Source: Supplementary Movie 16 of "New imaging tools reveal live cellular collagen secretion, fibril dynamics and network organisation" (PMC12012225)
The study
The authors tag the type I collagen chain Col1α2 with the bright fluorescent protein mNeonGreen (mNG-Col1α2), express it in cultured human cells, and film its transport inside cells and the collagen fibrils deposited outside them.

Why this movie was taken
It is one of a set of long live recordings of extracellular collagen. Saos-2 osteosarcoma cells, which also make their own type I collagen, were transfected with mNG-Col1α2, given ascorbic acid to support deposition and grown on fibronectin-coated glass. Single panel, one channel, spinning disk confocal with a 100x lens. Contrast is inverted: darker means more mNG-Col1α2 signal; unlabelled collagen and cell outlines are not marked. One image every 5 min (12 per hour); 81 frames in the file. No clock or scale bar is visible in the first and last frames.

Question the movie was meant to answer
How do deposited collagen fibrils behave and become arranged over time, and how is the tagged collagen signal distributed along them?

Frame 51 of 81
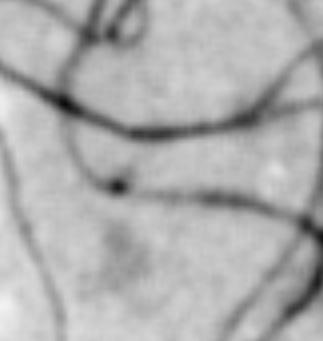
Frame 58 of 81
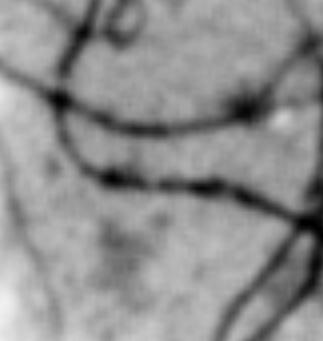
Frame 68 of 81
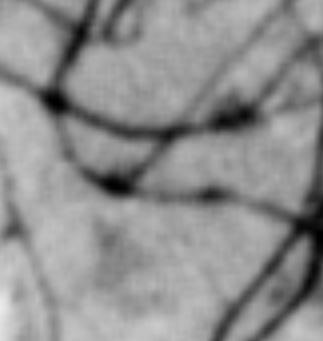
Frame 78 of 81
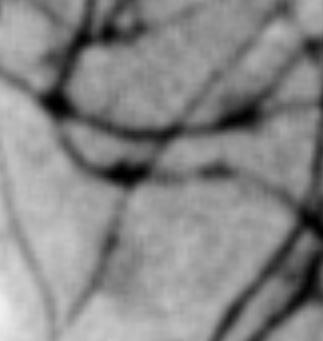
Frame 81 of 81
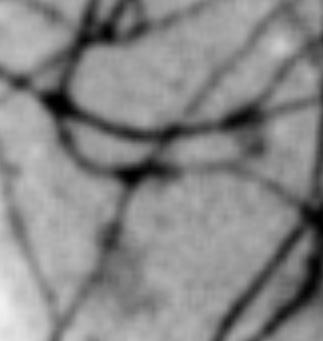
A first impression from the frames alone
A small round body that excludes label seems to travel through the mesh and pass the V junction as that junction changes. Seen: a compact spot paler than its surroundings lies just above the patchy arm near the far junction at frame 49. It is in open space at 51, nearer the V at 53 to 55, against the lower V branch at 58, and at the upper branch at 60, where that branch looks interrupted. It stays near there through 62 to 65, and a similar pale spot lies farther along at 78 and 81. The notes do not mention it. Its passage overlaps the thickening of the V junction and the temporary loss of V branches. Inference: a label-excluding object, such as a vesicle, lipid droplet, bleb or tip of an unlabelled cell process, may move along or push past the strands, displacing them or hiding them. It would be rare indirect evidence of the unseen cell handling the matrix. It could instead be several unrelated pale spots, or a processing halo beside dense signal, although in frames 51 to 53 it stands clear of any dense strand.

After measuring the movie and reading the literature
A small unlabelled body wanders past collagen strands
In one movie, a pale spot about 0.9 micrometre across, perhaps an ordinary unlabelled compartment in the overlying cell, wanders past a junction of collagen strands for about an hour, with no good evidence that it moves or builds the collagen.

What cannot be settled comes first. This is one object in one movie. There is no membrane or lipid label and no depth information, so its nature is untested. The paper's other movies cannot confirm or refute it: a spot of equal relative depth added to five of them was recovered in only 3 of 100 trials, because their haze is faint.

The spot itself is real. Tagged signal builds up as diffuse haze, the median grey level falling from 236 to about 150. Against it a compact pale spot is detected in 14 of the 16 frames from 51 to 66. It is about 0.9 um wide and cancels roughly 0.4-0.65 of the added haze. In frames 51-53 and 55 it stands clear of dense strands, so a halo is unlikely. All 20 detections after frame 45 lie in the zone near the V, about a fifth of the haze area. However, the detector recovered only 7 of 25 synthetic spots of 25 grey levels and 20 of 25 of 40, so weaker spots elsewhere would be missed.

Frames 51-66 are in spatial order (13.0 um against 20.9 um when shuffled, p=0.002), consistent with one object. Its displacement grows like a random walk. It wanders rather than travels: below the V to 58, between the branches at 60-62 and 65, below again at 66. The approach at 48-49 needs a 4.3 um step, frames 59 and 64 hold two pale patches, and the spot at 78-81 may be a different one.

Handling of collagen is not supported. The V junction darkened before the spot arrived, and its later darkness does not follow the spot's distance. The lower branch nearly vanishes at frame 59 and the upper breaks at 60 as the spot passes. A first lower-branch test looked positive (p=0.015), but distance falls with time; with a fixed site and local time baseline it is not significant (p=0.11), nor is the upper branch (p=0.42). Lower-branch gaps also occur at 69 and 72 with no spot detected.

The most economical reading is an unlabelled organelle shadowing collagen-containing cytoplasm. Saos-2 cells do carry such label, and the authors place fibrils beneath a live cell. That the haze is cytoplasm is inferred. The same frames are printed in Fig 8A, spot visible, without comment. Cells distorting fibrils and wandering lipid droplets are known. What remains is one uncommented pale body, probably a bystander.

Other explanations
Probabilities concern the nature of the object in frames 51-66.
1. Extracellular or intercalated body (shed vesicle, bleb, migrasome) or unlabelled process tip pushing past strands: about 18%. For: lower branch nearly lost (contrast 9) in frame 59 and upper branch broken about 0.6 um from the spot in frame 60, as it passes between 58 and 60; an uncorrected lower-branch test gave rho=0.64, p=0.015. Against: that test is confounded, because spot distance itself falls with time (rho=-0.74 to -0.81), and the corrected test is not significant. Lower-branch gaps (<20) occur in 59, 61 and 64 but also in 69 and 72 with no spot detected; the upper-branch gap below 20 is only in 64. Near (n=6) vs far (n=8) lower-branch ratio 0.88 vs 1.08, not decisive.
2. Gap between cell edges or thin patch in the lamella: about 14%. For: the less covered corner is similarly pale. Against: round, steady size, micrometre steps.
3. Two or more unrelated pale spots within 51-66: about 9%. For: two patches in 59 and 64; weak second spots would escape the detector. Against: time order p=0.002. For linking 77-81 to the rest, a separate spot is as likely as not.
4. Halo, compression or noise: about 4%. Against: frames 51-53 and 55 stand clear of dense strands; no spot of comparable strength elsewhere.

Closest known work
Nearest opened: PMC12012225 (source), same frames printed in Fig 8A, object not discussed. What is left as new: only noticing and measuring one uncommented pale body. PMC6759523 (opened, passages): GFP-collagen bone cultures, individual fibrils repeatedly distorted, presumed local cell motion or protrusions; same idea of an unseen cell moving fibrils, but no excluding body. PMC12595305 (opened, passages): tagged collagen I fibrils on the cell underside, fibrils close to punctate and presumed lysosomal compartments; no moving pale body in passages read. PMC8122965 (opened, passages): astrocyte lipid droplets with restricted, random or directed motion; positively labelled, different cell and sampling. Abstract only, not opened: PMC9684256 (lipid droplets in canine osteosarcoma cells), PMC5674152 and PMC11473597 (migrasomes). My searches did not surface a report of a label-excluding body moving past tagged fibrils.

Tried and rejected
A polynomial haze fit missed most visible spots; a ring-sector test gave many hits inside fibril loops. First synthetic test gave no output; repeated in a check, showing modest sensitivity in this movie and almost none in the others, so absence there was withdrawn as evidence. The shuffle test over all 20 detections (p=1.5e-4) includes doubtful links and is replaced by frames 51-66 (p=0.002). Junction thickening caused by the spot: rejected on timing. Spot-specific branch loss: not significant after correction. One track to frame 81: not accepted.

